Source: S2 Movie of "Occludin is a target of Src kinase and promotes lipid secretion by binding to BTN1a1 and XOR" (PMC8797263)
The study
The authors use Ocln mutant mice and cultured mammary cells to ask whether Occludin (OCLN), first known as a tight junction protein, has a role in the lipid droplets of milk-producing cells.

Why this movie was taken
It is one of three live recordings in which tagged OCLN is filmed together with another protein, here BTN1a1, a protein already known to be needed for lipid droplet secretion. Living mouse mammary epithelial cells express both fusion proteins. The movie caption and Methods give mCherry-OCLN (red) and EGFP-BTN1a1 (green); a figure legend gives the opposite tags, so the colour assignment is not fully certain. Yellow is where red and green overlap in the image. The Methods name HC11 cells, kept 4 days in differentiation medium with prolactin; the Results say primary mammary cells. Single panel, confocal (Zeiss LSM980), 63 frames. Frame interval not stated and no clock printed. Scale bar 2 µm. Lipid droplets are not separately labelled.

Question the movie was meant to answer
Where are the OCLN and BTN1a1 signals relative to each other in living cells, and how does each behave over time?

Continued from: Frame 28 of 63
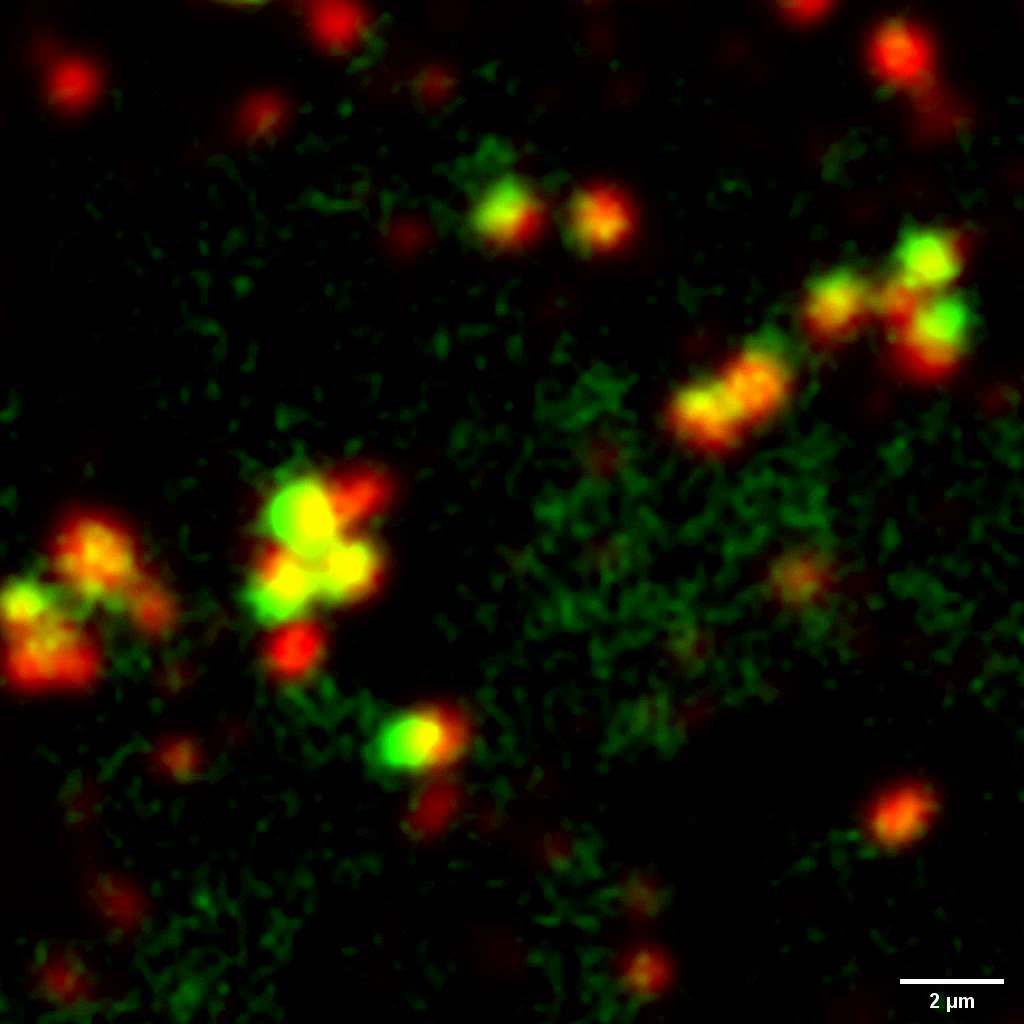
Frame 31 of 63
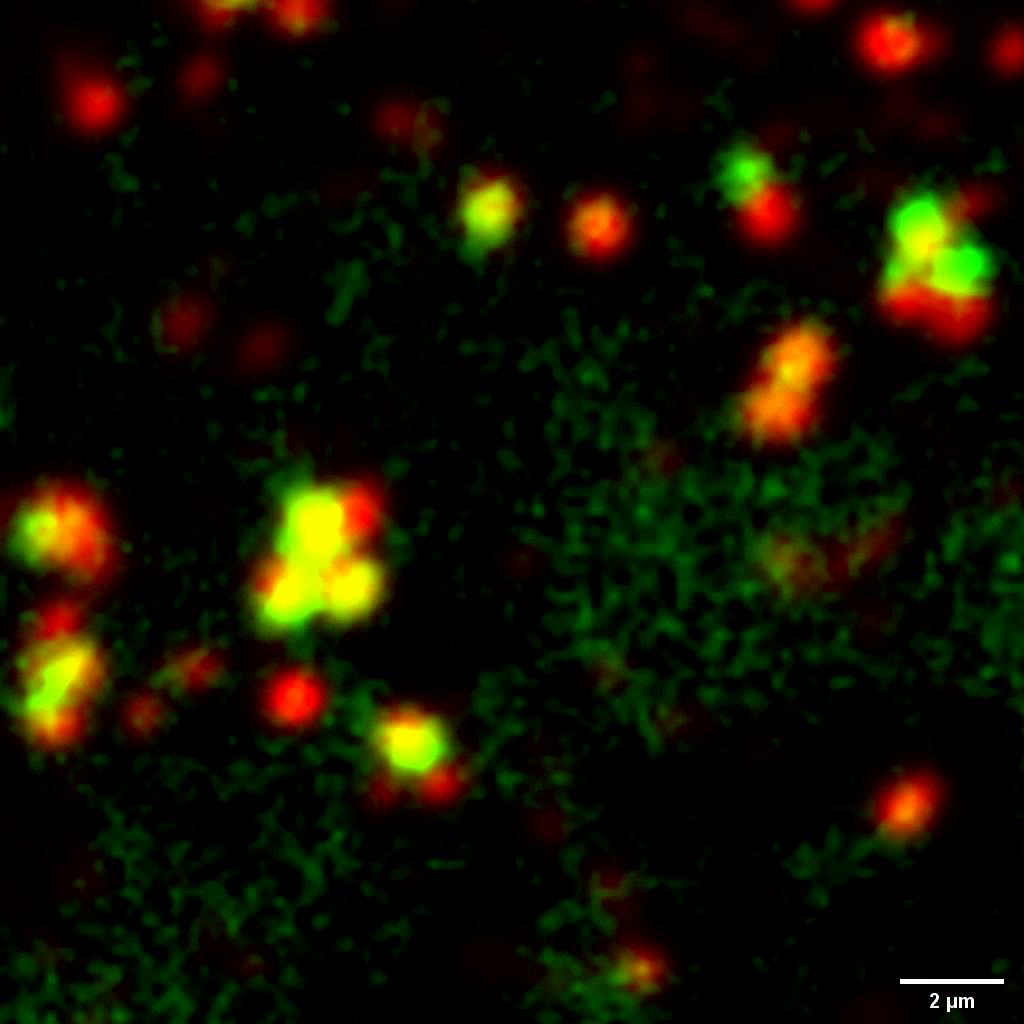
The OCLN- and BTN1a1-bearing bodies again loosen contacts while the core of the main packet holds. Its OCLN-rich tail backs off about 1 µm, still without visible BTN1a1, but the OCLN-rich lobe stays against the uppermost body. Attachment therefore differs between neighbours, probably through weak tethers or tracks. A small OCLN-rich body appears to leave the neighbouring cluster and approach the tail without settling. The dim OCLN-rich body lies against the solitary mixed body in the last two frames, making association more likely.

Across the field, the mixed body leaves the BTN1a1-rich group and travels about 2 µm, its signals splitting with BTN1a1 ahead. One member of the pair splits similarly before swinging about 1 µm, then its signals reunite while the pair stays together. In the BTN1a1-rich group, BTN1a1 shifts the same way across its members as the group moves. Signals that separate and reunite favour a channel delay over lasting subdomains, so some earlier "OCLN-rich sides" of this group were probably displaced signal.

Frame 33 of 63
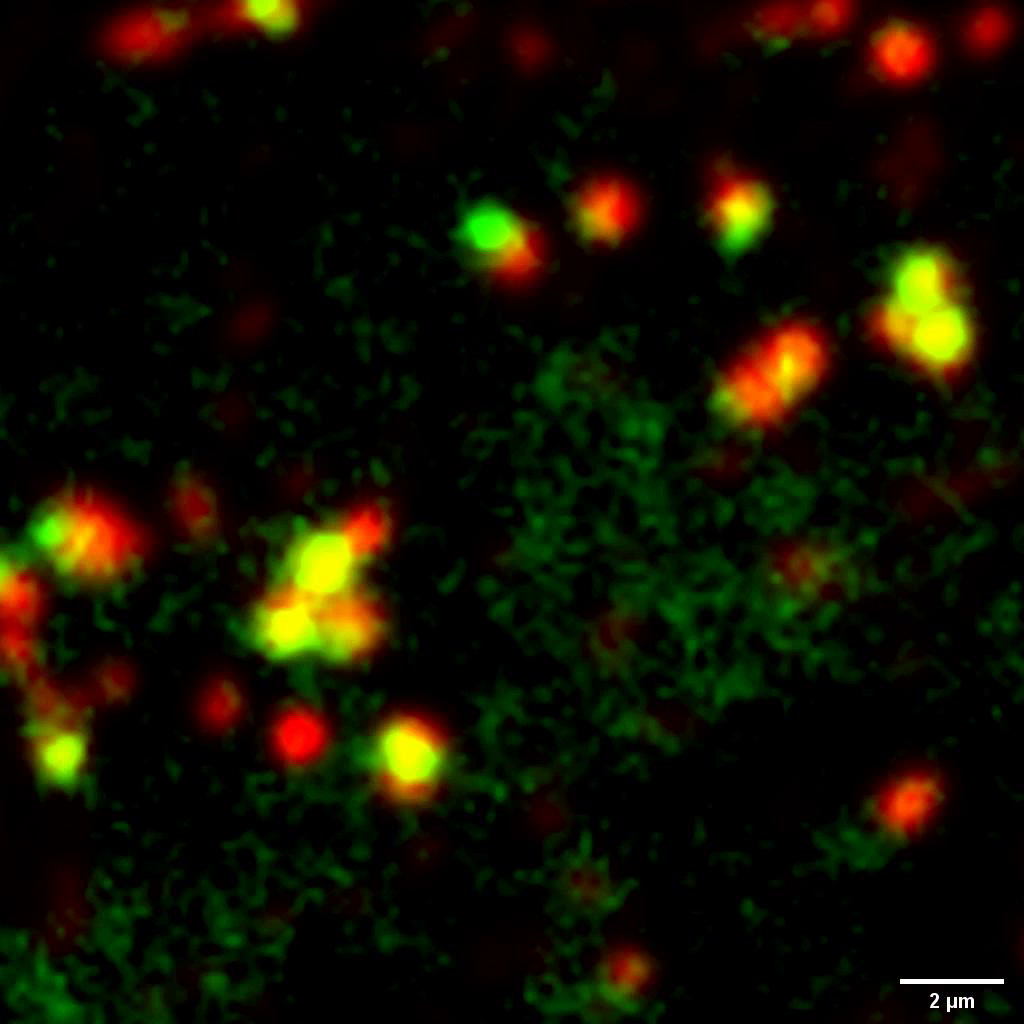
The main packet, its detached OCLN-rich tail and the small OCLN-rich body beside the tail all shift in broadly the same direction, by about 0.5-0.9 µm. Shared cytoskeleton or local cytoplasmic flow may therefore keep these neighbours together without direct tethers, though this is not whole-field drift, because bodies elsewhere move differently. The tail still gains no clear BTN1a1; one packet member looks richer in OCLN, too briefly to call a loss of BTN1a1.

At the cell region beside the packet, the lower chain opens and leaves a BTN1a1-rich body trailing a faint OCLN strand. This could be a stretched membrane, small bodies in a row or OCLN signal lagging during motion.

Across the field, the travelling mixed body goes on for about 1.3 µm and then comes back about 1 µm, with BTN1a1 pointing toward each next position. The BTN1a1-rich group does likewise, then its signals largely coincide. Both strongly favour a channel delay and co-transport.

The dim OCLN-rich body beside the solitary one fades to a rim, so binding remains unproven: it may have tucked behind or left focus.

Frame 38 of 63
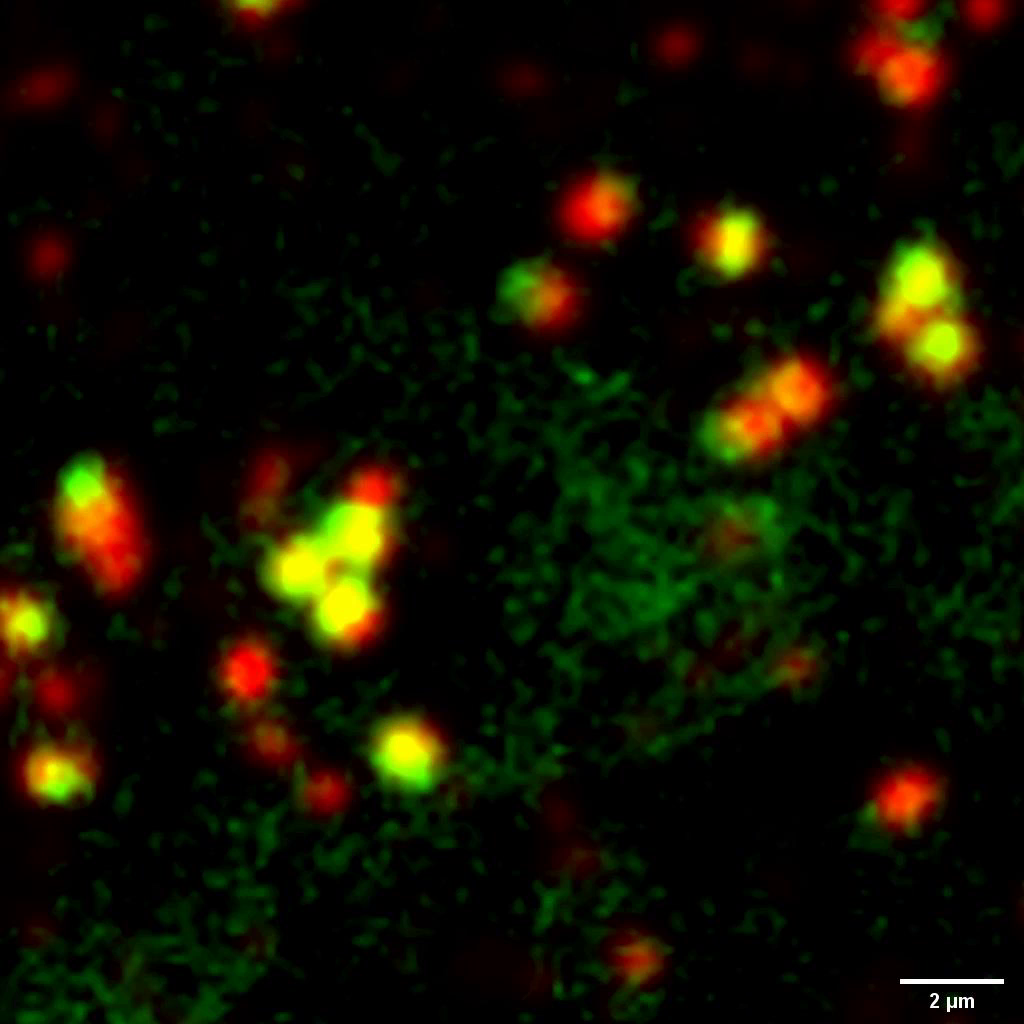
The OCLN-rich tail and the small body beside it now make contact, reorient and come apart, showing reversible docking rather than fusion. They touch, merge into one elongated signal for about two frames, then resolve again as a bright body and a dim one on its other side, probably the same partner. Weak tethering, shared tracks or overlap in depth could explain this.

The main packet keeps its three mixed bodies and OCLN-rich lobe. The member that briefly looked OCLN-rich regains strong BTN1a1 by the next frame, so it had not lost the protein. The lower chain's faint strand resolves into separate bodies, making a row of vesicle-like structures likelier than a stretched membrane.

Across the field, the travelling mixed body now stays within about 0.8 µm with its signals mostly overlapping. The mixed body that jumped at the start, beside an OCLN-rich one, moves instead: it covers about 1.5 µm carrying both signals, then lingers and dims. BTN1a1 leads at first, but once points sideways without a matching displacement, so channel delay may not explain every offset; rapid back-and-forth movement or uneven membrane composition remains possible.

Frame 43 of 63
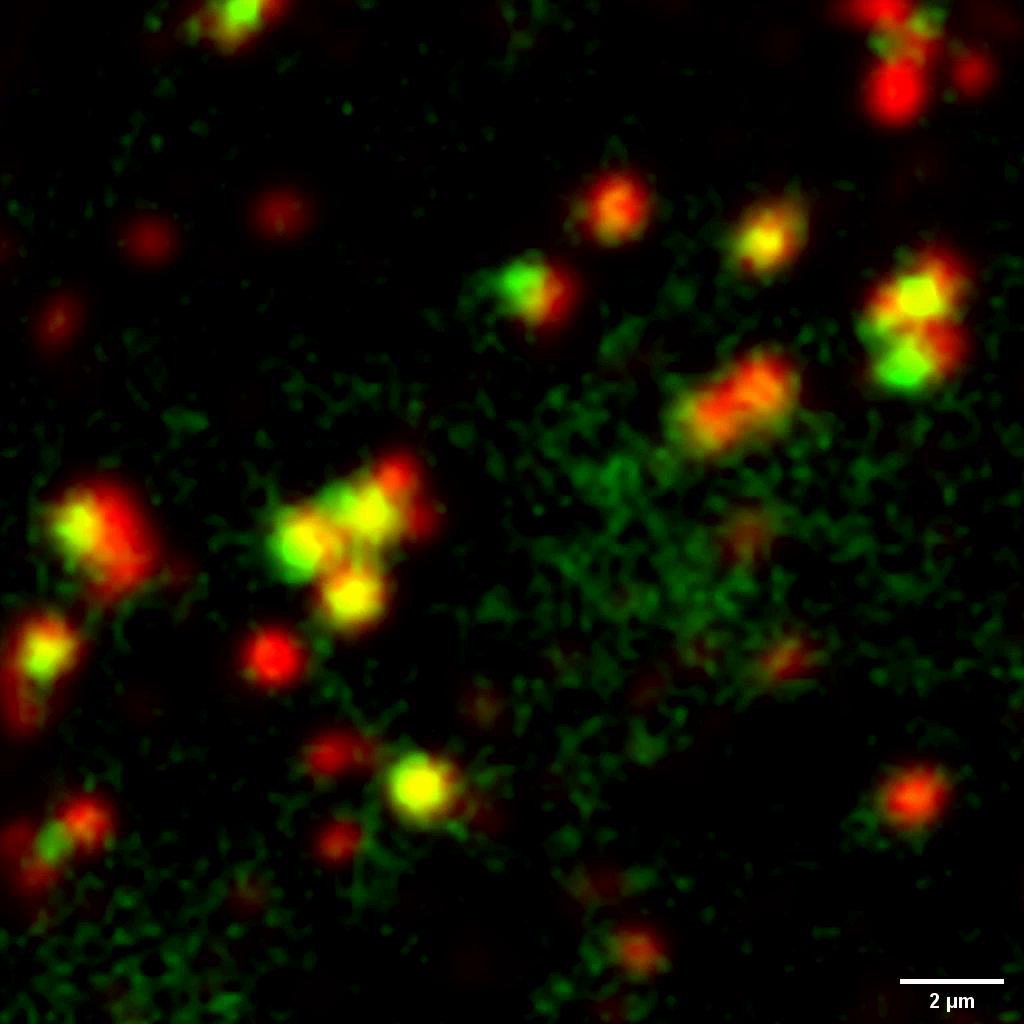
The OCLN-rich tail now moves independently of the main packet, so lasting tethering to it looks less likely. The tail first drops onto a small OCLN-rich body, forming a joint signal for about two frames. It then appears to release that partner and jumps roughly 2 µm back toward the packet, before retreating more than 1 µm in the next frame. Motor bursts along a track or movement with the surrounding cytoplasm could drive this, though the jump is large enough that identity is inferred from size and brightness. The tail still shows no clear BTN1a1. The packet's three mixed bodies and OCLN-rich lobe flex but stay together.

Across the field, the travelling mixed body makes an outward and return trip of over 1 µm, with BTN1a1 ahead each way and overlap restored at the end. This strongly supports channel delay and co-transport. In the elongated cluster beside the packet, BTN1a1 instead stays toward one end for several frames, more consistent with touching bodies of different composition.

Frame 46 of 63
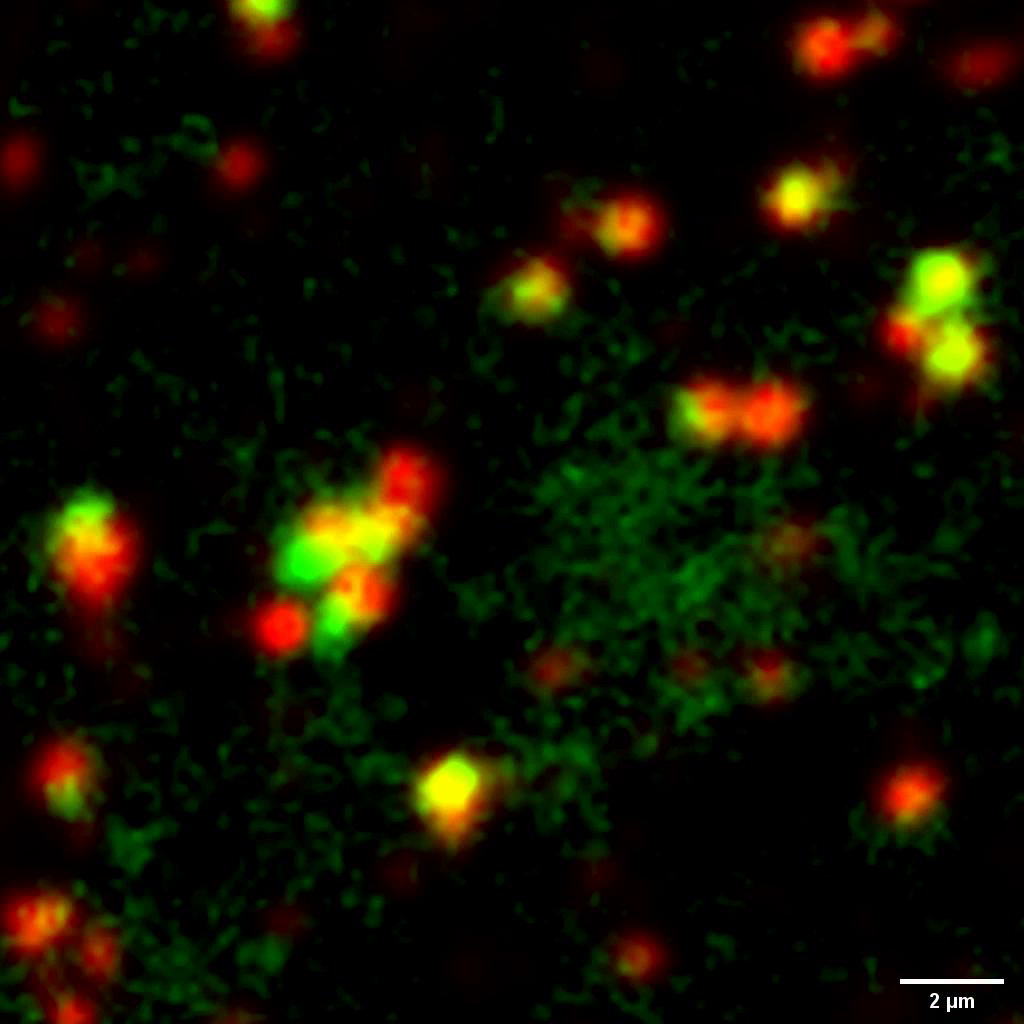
The OCLN-rich tail returns toward the main packet and stops against its lower member, so its earlier retreat was reversible. It stretches briefly during the approach, probably through motion, and still gains no clear BTN1a1. Two small OCLN-rich bodies near it disappear, probably by leaving focus, although docking with the tail cannot be excluded. The packet's signals coincide just before BTN1a1 shifts the same way in its left and lower members. The new BTN1a1 beside the tail is therefore more likely displaced signal than transfer.

Below the elongated cluster, a mixed body moves over 1 µm: BTN1a1 leads by as much as about 1 µm, then largely rejoins OCLN. This again favours co-transport recorded with a channel delay. In contrast, the elongated cluster keeps BTN1a1 toward one end as it turns, and an OCLN-rich spot remains beside the two BTN1a1-rich bodies across the field even when their signals overlap. Both suggest touching bodies with different protein compositions.

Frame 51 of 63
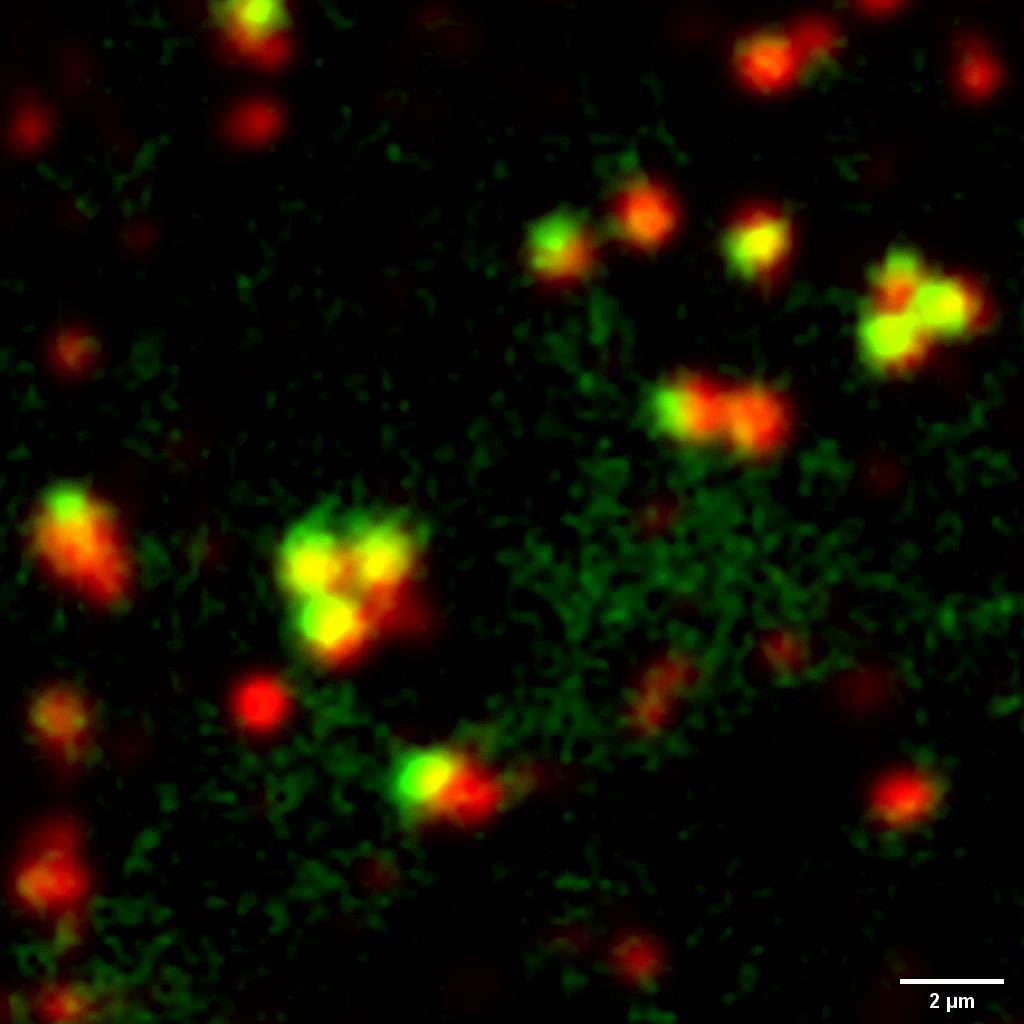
The main packet reorganises without losing members: its three mixed bodies fold into a triangle as its OCLN-rich lobe swings around their outer side and dims, probably leaving the focal plane. The OCLN-rich tail drops off by the next frame but then hovers beside the packet, its centre about 1.5-2 µm from the nearest member, and only clearly draws away at the end, still without BTN1a1. The BTN1a1 seen beside it stays with the packet, so that contact transferred nothing detectable. Undocking here looks hesitant, as if weak contact or shared surroundings hold the tail close.

Across the field, the BTN1a1-rich group turns as a unit, suggesting stable attachment. Its OCLN-rich member comes to show BTN1a1 overlap, so I probably overstated its difference in composition; rolling into focus is likelier than exchange. Below the packet, an OCLN-rich region persists beside a nearly stationary BTN1a1-rich body, better explained by a docked neighbour or subdomain than by channel delay.

Delay still fits the moving bodies: in two mixed bodies, BTN1a1 separates toward the next position, then rejoins OCLN, supporting co-transport.

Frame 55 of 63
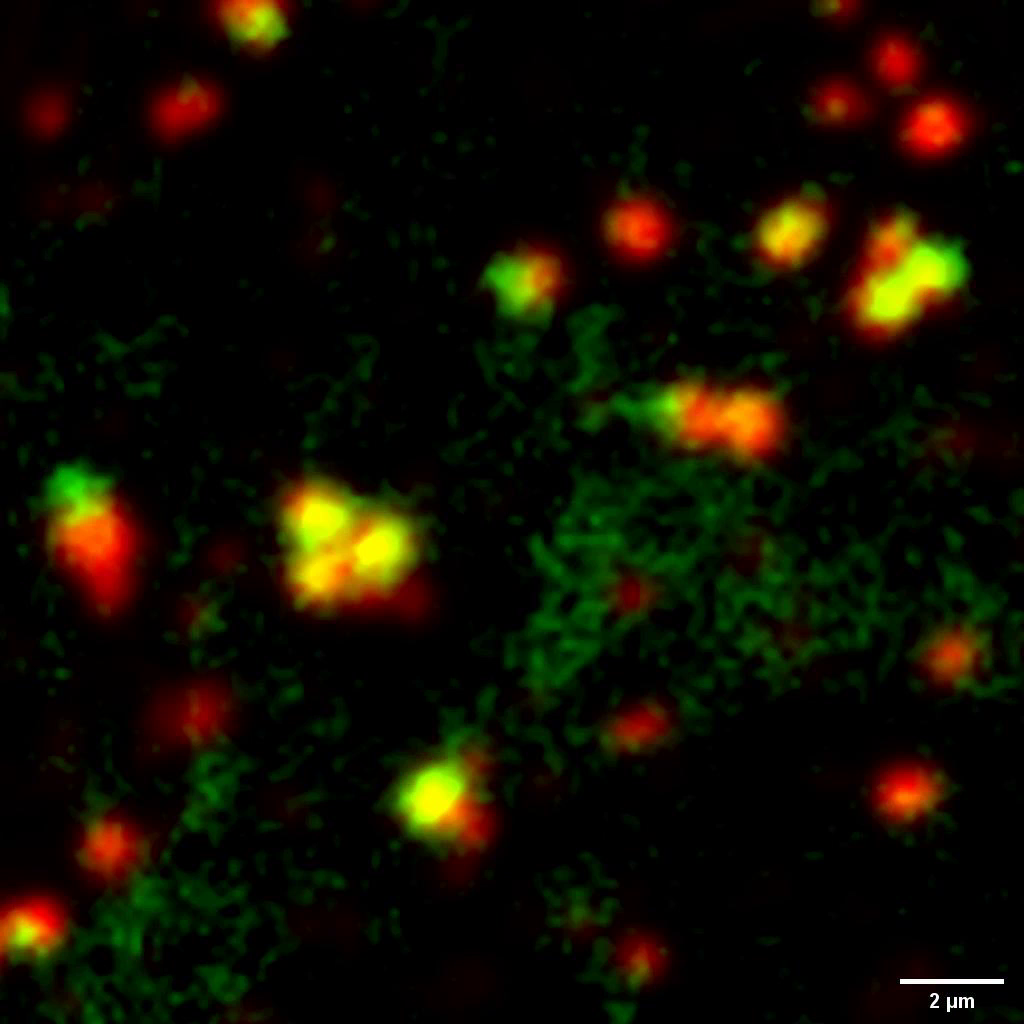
One OCLN-rich body now makes a sustained directional run, so transport along a track is likelier than random jostling alone. Beginning in a pair, it moves about 3.5 µm toward the BTN1a1-rich group and stops short of it, while its apparent partner drops behind.

A second OCLN-rich body, nearly stationary beside the upper mixed body, now shows less than half of its earlier BTN1a1 signal while its OCLN falls by only about a tenth. Its mixed neighbours keep theirs, so general bleaching does not explain it. Acidification quenching EGFP, sorting of BTN1a1 out of the membrane, or a BTN1a1-bearing part turning out of focus could each do so.

The main packet stretches upright, then refolds, its three mixed bodies and dim OCLN-rich lobe still together. The OCLN-rich tail approaches, then retreats and fades, probably leaving focus, without gaining BTN1a1. Below the packet, OCLN-rich material swings around the BTN1a1-rich body and ends as two lobes, favouring docked neighbours over a fixed subdomain. Near the cell region beside the packet, a mixed body moves more than 2 µm with BTN1a1 ahead, again supporting co-transport recorded with a delay. Delay does not explain everything: BTN1a1 stays at one end of the elongated cluster, and repeatedly marks the same end of a nearly stationary pair across the field.

